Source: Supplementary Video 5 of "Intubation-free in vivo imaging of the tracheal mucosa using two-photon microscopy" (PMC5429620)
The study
The authors film the tracheal mucosa of living, anaesthetised, spontaneously breathing mice by two-photon microscopy through a window placed on the surgically exposed trachea. They compare two ways of holding the trachea still: a tube inserted into it (intubated), or external supports at its sides (intubation-free).

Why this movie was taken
It shows intraepithelial dendritic cells (IE-DCs), immune cells of the airway lining that have branching extensions, in an intubated animal. CD11c-EYFP reporter mouse: CD11c-positive dendritic cells are yellow; white arrows point out IE-DCs among them. Qtracker 655, a vascular label shown in cyan, was injected intravenously during image acquisition to mark blood vessels. Single panel. The printed clock (hh:mm:ss.ms) runs from 0 to 30 min 30 s; 62 frames imply about 30 s per frame. Scale bar 80 µm.

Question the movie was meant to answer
How do the IE-DCs and their extensions look and behave over time in an intubated trachea, and what is the state of the blood supply there?

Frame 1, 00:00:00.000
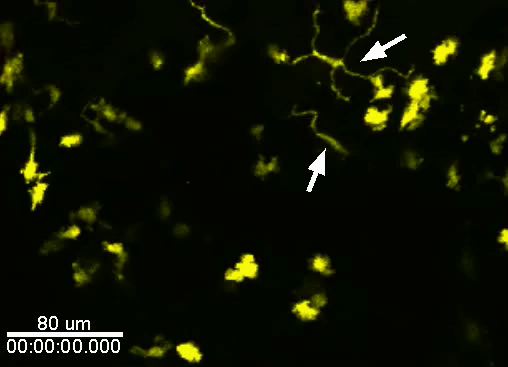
The tracheal mucosa is an epithelium lying over a vascularised connective tissue, and CD11c-positive cells police both layers. Intraepithelial dendritic cells hold thin processes at the base of the epithelium and are thought to sample antigen there; in unintubated tracheas filmed in the same study these processes spread in the plane of the basement membrane, not up through the epithelium, and keep probing. Subepithelial vessels supply oxygen and deliver replacement precursors, so cell behaviour has to be read against perfusion. A tube in the lumen could press on the mucosa and restrict that flow, which is what the intravenous Qtracker will test.

At the start, the CD11c-EYFP reporter shows two broad forms. One arrowed IE-DC has a slender body with a few long, curving processes spanning roughly 85 µm. The other shows a rod-like body and one long, kinked process. Processes are continuous, but so few and so long that the cells look stretched: unintubated IE-DCs in the same study carry many shorter processes around the body. Most other EYFP-positive cells are compact or lobed, brighter and with few extensions; these are probably subepithelial dendritic cells or macrophages, though depth cannot be judged from this view. Some fainter, blurred cells probably lie off the focal plane.

No vessel is outlined by Qtracker. Because the dye is injected during acquisition, this probably precedes its arrival and says nothing yet about blood flow. Process movement likewise needs later frames.

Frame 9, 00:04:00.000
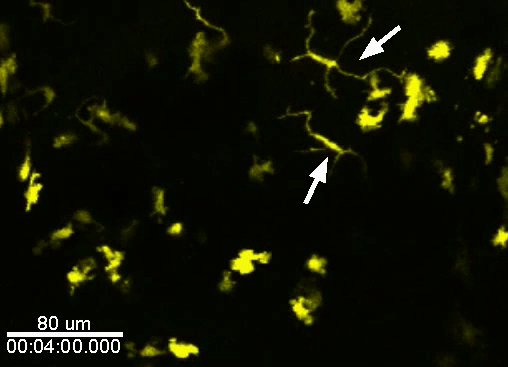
The two kinds of CD11c-positive cell are behaving differently: the IE-DCs hold their processes in place while several compact cells reshape continually. The larger arrowed IE-DC keeps essentially the same branching pattern for four minutes. In unintubated tracheas of the same study, IE-DC processes extend, bend and withdraw over a few minutes, so this stillness probably reflects lost probing activity under intubation, though firm attachment could contribute.

The second IE-DC proves to be branched. Its body sharpens and side processes become visible within 30 s, with a fine curved one clearer later. Because other cells brighten or fade over the same interval, a small focal shift probably revealed much of this arbor, though some extension remains possible.

Below the larger IE-DC, a compact cell curves progressively toward its neighbour, nearly enclosing a dark space. A lobed cell farther away pushes out a new lobe, suggesting actin-driven protrusion without clear migration, while a separate, dimmer cell beneath it gradually becomes visible across a dark gap. Qtracker still outlines no vessel; without a known injection time, that cannot yet distinguish delayed dye from blocked flow.

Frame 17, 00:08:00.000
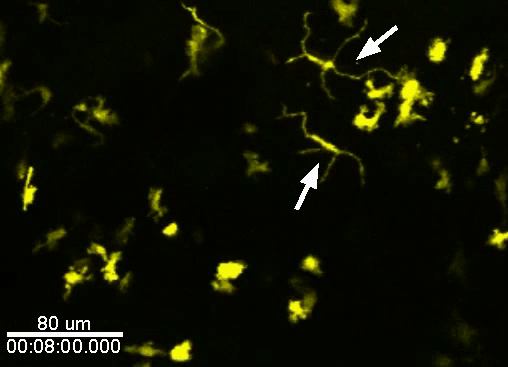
The lobed compact cell now pulls in the extension it had made and starts to crawl: its side lobe narrows to a necked knob by 4:30, thins to a short spur by 5:30–6:00, is absorbed by about 7:00, and leaves a rounded cell by 8:00. Allowing for tissue drift, its centre shifts about 10 µm away from the lost lobe, partly because the lobe is withdrawn, so the protrusion did not become a leading edge. Actomyosin contraction after a failed adhesion is a likely cause, though only shape is visible. The dimmer cell beneath it brightens, and the moving cell comes to lie against it.

The larger IE-DC again keeps every main branch, so eight minutes pass with little of the reshaping expected of a probing IE-DC. The second IE-DC's curved distal process and lower branch, already faintly visible, become distinct fairly abruptly between 5:30 and 6:00. Processes on unrelated cells also appear then while others dim, so a small change in focal depth is likelier than rapid outgrowth, and this arbor is probably larger than first seen.

Qtracker still outlines no vessel, leaving perfusion unresolved; the compact CD11c-positive cells nonetheless remain motile.

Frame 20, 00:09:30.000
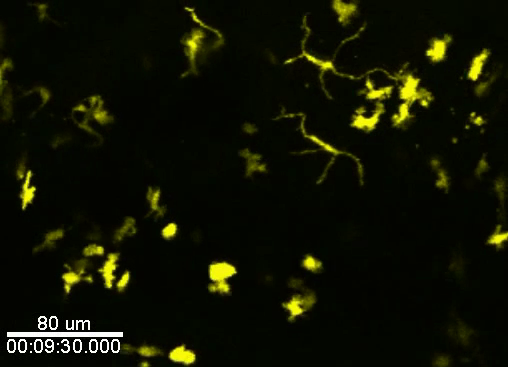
The compact CD11c-positive cells keep remodelling, and one is now crawling, while both IE-DCs retain their arbors. The lobed cell that earlier lost its protrusion is displaced by about 6 µm relative to its neighbours, mostly between 8:30 and 9:30, in the same direction as before. It slides over the dimmer cell beneath it, which hardly moves. Several minutes of travel one way suggest real migration and not a single contraction.

Beside the larger IE-DC's longest process, a two-part compact cell, or two touching cells, narrows at the junction as the lower part draws in its side projection. The cell that had nearly enclosed a dark space now forms a wider, open cup, so the earlier curling did not lead to visible engulfment.

The second IE-DC's side and lower branches look clearer at their tips, but fine focus could explain this without outgrowth. Qtracker still outlines no vessel, so perfusion remains untested.

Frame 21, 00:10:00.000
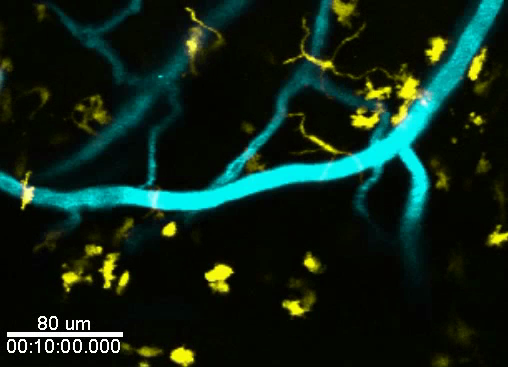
Blood carrying Qtracker now fills the mucosal vessels. Within one 30 s interval a trunk about 13–15 µm wide and its branches, some only about 5 µm across, go from unlabelled to outlined. These vessels are therefore open and connected to the circulation despite the tube, and their earlier darkness reflected dye that had not yet arrived. Filling was too quick to give its direction or the flow speed, so reduced flow remains possible. The trunk is probably a venule or arteriole. Dimmer branches may lie deeper or carry less labelled plasma. The dye shows sharp borders and no obvious haze outside, so no gross leak is apparent yet.

Both IE-DCs keep their arbors. Two processes of the second still cross the trunk as pale lines, partly masked by its signal; they probably lie in or just under the epithelium above it, so overlap does not prove contact. The compact cells clustered nearby lie close to the trunk and its branches, while the cup-shaped cell thickens slightly.

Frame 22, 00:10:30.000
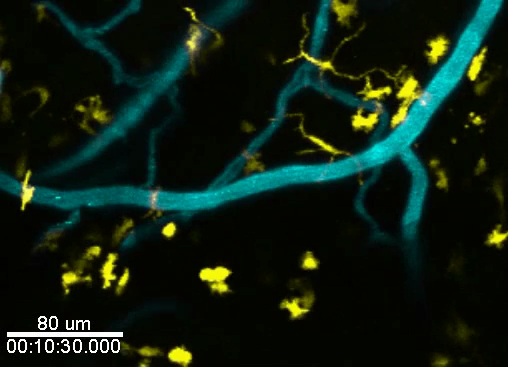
The dye is moving from a concentrated first pass towards even mixing in the blood. The near-saturated Qtracker signal in the trunk falls by roughly 40%, while parts of the wide oblique vessel become slightly brighter and clearer, and a branch below the trunk and the distal part of a thin loop fill in. These opposite changes argue against a simple drop in detection sensitivity, and show that some dim branches had still been filling. The order suggests that the trunk is upstream, probably an arteriole, and the wide vessel a venule, but depth could also contribute. Lengthwise streaks in the trunk probably reflect moving blood cells and plasma, though they give no speed. Vessel borders stay sharp, with no obvious leak.

With less masking, the second IE-DC's processes can be followed across the trunk and just beyond, and both IE-DC arbors persist. The bright lobed cell crawls on by about 3 µm, while the dimmer cell beneath it stays in place.

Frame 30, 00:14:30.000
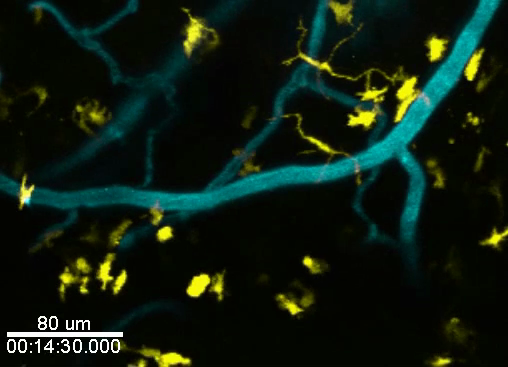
Blood supply stays open while the compact CD11c-positive cells travel. The lobed cell's bright body moves about 11 µm relative to its neighbours in four minutes (roughly 3 µm/min), leaving the dimmer cell it had been lying against nearly in place. By 14:00 a dark gap separates them.

Another cell, whose body lay across the trunk, withdraws from over it between about 11:00 and 12:30. Its bulk gathers at the vessel margin and a thin process stays behind across the trunk. Actomyosin contraction behind new adhesions could drive both moves, but neither is shown to be directed.

Both IE-DCs keep their main branches, again with little probing movement. Qtracker continues to fill the trunk and fine branches without a clear leak, and its changing streaks and brief bright spots suggest continuing flow. Some label also stops moving: from 12:00 a strongly Qtracker-bright patch sits at the trunk's margin beside a compact cell lying across it, perhaps dye aggregate or a labelled cell held at the wall, or dye taken up by the CD11c-positive cell. The oblique vessel's fading could reflect a focal shift.

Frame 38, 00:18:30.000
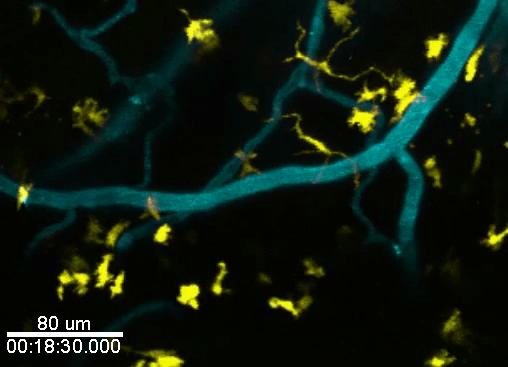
The compact CD11c-positive cells keep crawling and reshaping while blood supply remains open. The lobed cell's bright body moves about 8 µm farther from the cell it had passed, which stays near its original site and stretches into a slender form with a knobbed end. Both change shape independently across a widening gap.

The cell that had drawn back to the trunk's margin extends across the vessel again between about 16:00 and 18:00 as its body slims, so its withdrawal was reversible probing, not departure. The cup-shaped cell flattens and reaches sideways. Cycles of actin protrusion and contraction probably drive these changes.

Both IE-DCs retain their main branches. A short upright stalk between the larger one's longest process and the compact cell below it is lost by 17:00; it could belong to either cell, and retraction or focus could explain the loss. From about 17:30 the tip of the branch descending from the larger IE-DC's body fades.

Qtracker still fills the vessels with sharp borders, but a very faint haze now begins to show outside parts of them, beyond the trunk and near its upper branches. It is too weak to call: slow leak or out-of-focus vessels would look alike. A bright spot persists at the lower loop junction from about 16:00, perhaps dye aggregate or a labelled cell held at the wall; local flow there is unresolved.

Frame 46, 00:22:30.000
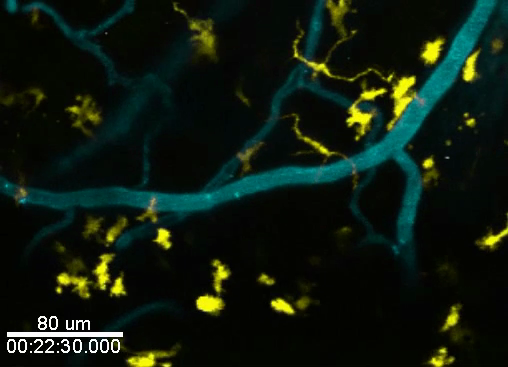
The larger IE-DC now loses a whole branch. The process descending from its body, more than 20 µm long until recently, shortens rapidly between about 19:30 and 21:00 and leaves a stub of about 5–7 µm, briefly with two tiny twigs. The rest of this cell and the second IE-DC stay clear over the same minutes, so true retraction is likelier than a focal shift. The other main arbors hold. The cell is therefore losing reach without visibly sending out a replacement; in other intubated tracheas of the same study IE-DCs also lose extensions.

The compact cells continue crawling. The bright body turns back towards the side of the slender cell it had passed: by 19:00 it pushes out a foot, flows into it by 20:00, then glides on, covering about 16 µm (roughly 4 µm/min) to stop just below that cell. This time the protrusion did become a leading edge. The slender cell thickens and sprouts side lobes as the gap nearly closes. Local patrolling or a chance turn would both fit. Beside the trunk, the cup-shaped cell draws out into a curved arm, and its neighbour elongates along the vessel margin.

Qtracker keeps the vessels outlined, but the faint haze beyond the trunk grows while the vessels themselves dim, which suggests slow leakage, though scattered or out-of-focus light is possible. Bright patches in the oblique vessel appear progressively farther along it until about 21:00, then fade, perhaps labelled cells or aggregates moving slowly near the wall. The loop-junction spot persists, and three small fixed spots appear on the trunk at about 22:00–22:30.

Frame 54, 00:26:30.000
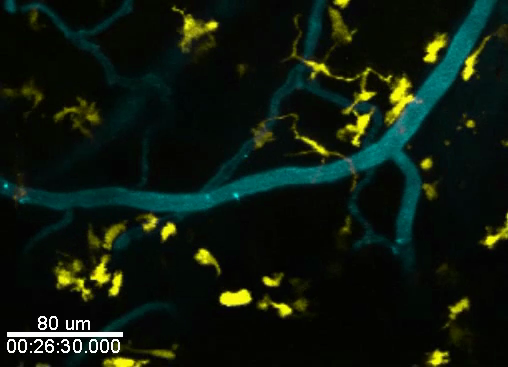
The CD11c-positive compact cells go back to dispersing, and the two cells that had met now crawl apart. The bright body lengthens and glides about 20 µm away (roughly 5 µm/min), while the other travels about 16 µm the other way, rounds up at its front and trails a tapering tail by 26:00. That tail suggests rear contraction behind a leading edge, and the parting implies their contact, if any, was brief. Along a branch of the trunk, another cell creeps for about 17 µm, mostly after 24:00, perhaps guided by perivascular matrix. One lying across the trunk's lower margin draws back and rounds up, while a cell beyond the trunk grows a long thin process.

Under the larger IE-DC's longest process, the compact cell changes form: it slims, keeps an upright stalk reaching that process and draws out a thin tail on the other side. The IE-DC's own lost descending branch does not regrow; only the short stub remains. The rest of both arbors persists with little movement.

Qtracker keeps the vessels outlined with sharp borders, yet the vessels go on dimming, the oblique one most, while a faint haze persists beyond the trunk and spreads to other tissue; slow leakage is likely but not proven. The three bright spots on the trunk stay fixed for four minutes, probably dye aggregates or labelled cells held at the wall.

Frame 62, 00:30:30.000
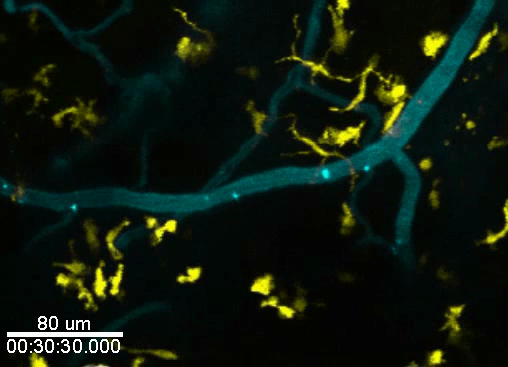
The compact CD11c-positive cells finish the film still actively crawling, while both IE-DCs remain largely in place. The large bright body travels about 20 µm (roughly 5 µm/min) to a small cluster. A small cell there shrinks from view by 30:00 as it arrives, probably leaving the focal plane; engulfment is not shown. The cell it had met earlier turns, draws in its tail by 28:30 and covers about 16 µm over the interval, still separating.

The compact cell under the larger IE-DC's longest process completes its change of form: by 28:30 its thick body has thinned into a continuous, hooked, slender cell about 40 µm long, its upper end overlying that process. It now resembles an IE-DC branch, but it is the former compact cell, drawn out; compact and slender shapes are therefore not always fixed cell types. The IE-DC's own descending branch remains a stub. The second IE-DC keeps its lower branches and distal arc; the outer part of its kinked upper process dims in the last 30 s, as other cells change clarity, so focus is likely.

Qtracker shows the trunk open, with streaks and sharp borders, but now at about half the signal it had just after mixing, while a faint haze lies over much of the tissue. New bright spots lodge along it, one from about 27:00–27:30 and two between 29:30 and 30:00, while older ones have persisted about eight minutes. Dye aggregates or labelled cells may be sticking to the wall. Perfusion therefore continues, but normal flow speed, a tight vessel wall and an uninflamed endothelium remain unproven.

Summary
The tracheal mucosa keeps two forms of CD11c-positive cell above and around a perfused vessel network. The arrowed IE-DCs carry a few long, thin processes and held most of them almost still for 30 min. Some changes, including the second cell's lower branches sharpening (5:30–6:00), were abrupt and probably reflect focus. One was probably real: the larger cell's descending branch, over 20 µm long, withdrew to a stub between about 19:30 and 21:00 and did not regrow.

The compact cells, probably subepithelial dendritic cells or macrophages, reshaped throughout. A lobed cell formed and withdrew a protrusion by about 7:00, crawled over and past a dimmer neighbour, came back beside it by 22:30, then left again at about 5 µm/min. Another compact cell thinned by 28:30 into a hooked, slender form touching or overlying the larger IE-DC. Actin protrusion and actomyosin contraction probably drive this.

Qtracker outlined vessels by 10:00. The trunk then dimmed as other branches filled by 10:30, consistent with dye mixing through the blood. The trunk and most branches stayed outlined to 30:30 but lost about half of their remaining signal, a faint haze grew outside them from about 16:30, and bright spots accumulated along the trunk.

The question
In this intubated trachea, the IE-DCs have long, sparse processes with little movement of the main branches (0:00, 9:30, 22:30, 30:30), apart from one branch lost. In the unintubated tracheas of the same study, IE-DCs carry many shorter processes that reshape within minutes, and the outline changes more over eight minutes than here. Other intubated cells there also lose extensions. The stillness is therefore probably not normal anchoring; the study describes these extensions as abnormally elongated and immotile. Lost probing with the tube in place fits, but few cells are compared and the mechanism is unknown.

Blood reaches the mucosa: the trunk and small branches fill between 9:30 and 10:00, then redistribute dye by 10:30, showing open, connected vessels. Later streaks suggest continuing flow, so the altered IE-DC behaviour is not explained by gross loss of blood supply. The compact cells' steady crawling also argues against general tissue failure. Labelled plasma alone does not establish flow speed, so normal perfusion is unproven.

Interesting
Bright Qtracker spots persist at the trunk's margin from 12:00, at the lower loop junction from about 16:00 and at more trunk sites by 30:30. They could be dye aggregates, dye-laden leukocytes or small thrombi held at the wall. Their persistence is fairly certain, their identity is not. Labelling platelets, Ly6G and endothelium, with and without intubation, would test this.

A faint Qtracker haze grows outside the vessels while the vessels dim. Slow leakage is plausible, since another intubated trachea in the study leaks injected dextran strongly, but out-of-focus light, dye clearance and focal drift could contribute, and the oblique vessel fades most. Confidence is moderate to low. Repeated z-stacks, red-cell line scans and a second plasma dye would distinguish these.

A compact cell became slender beside the larger IE-DC, and two compact cells met and parted. These could show changes between cell states, information exchange or chance. The shapes and paths are clear; depth, contact and identity are uncertain. Three-dimensional tracking with sparse multicolour labelling, compared with randomised tracks, would help.

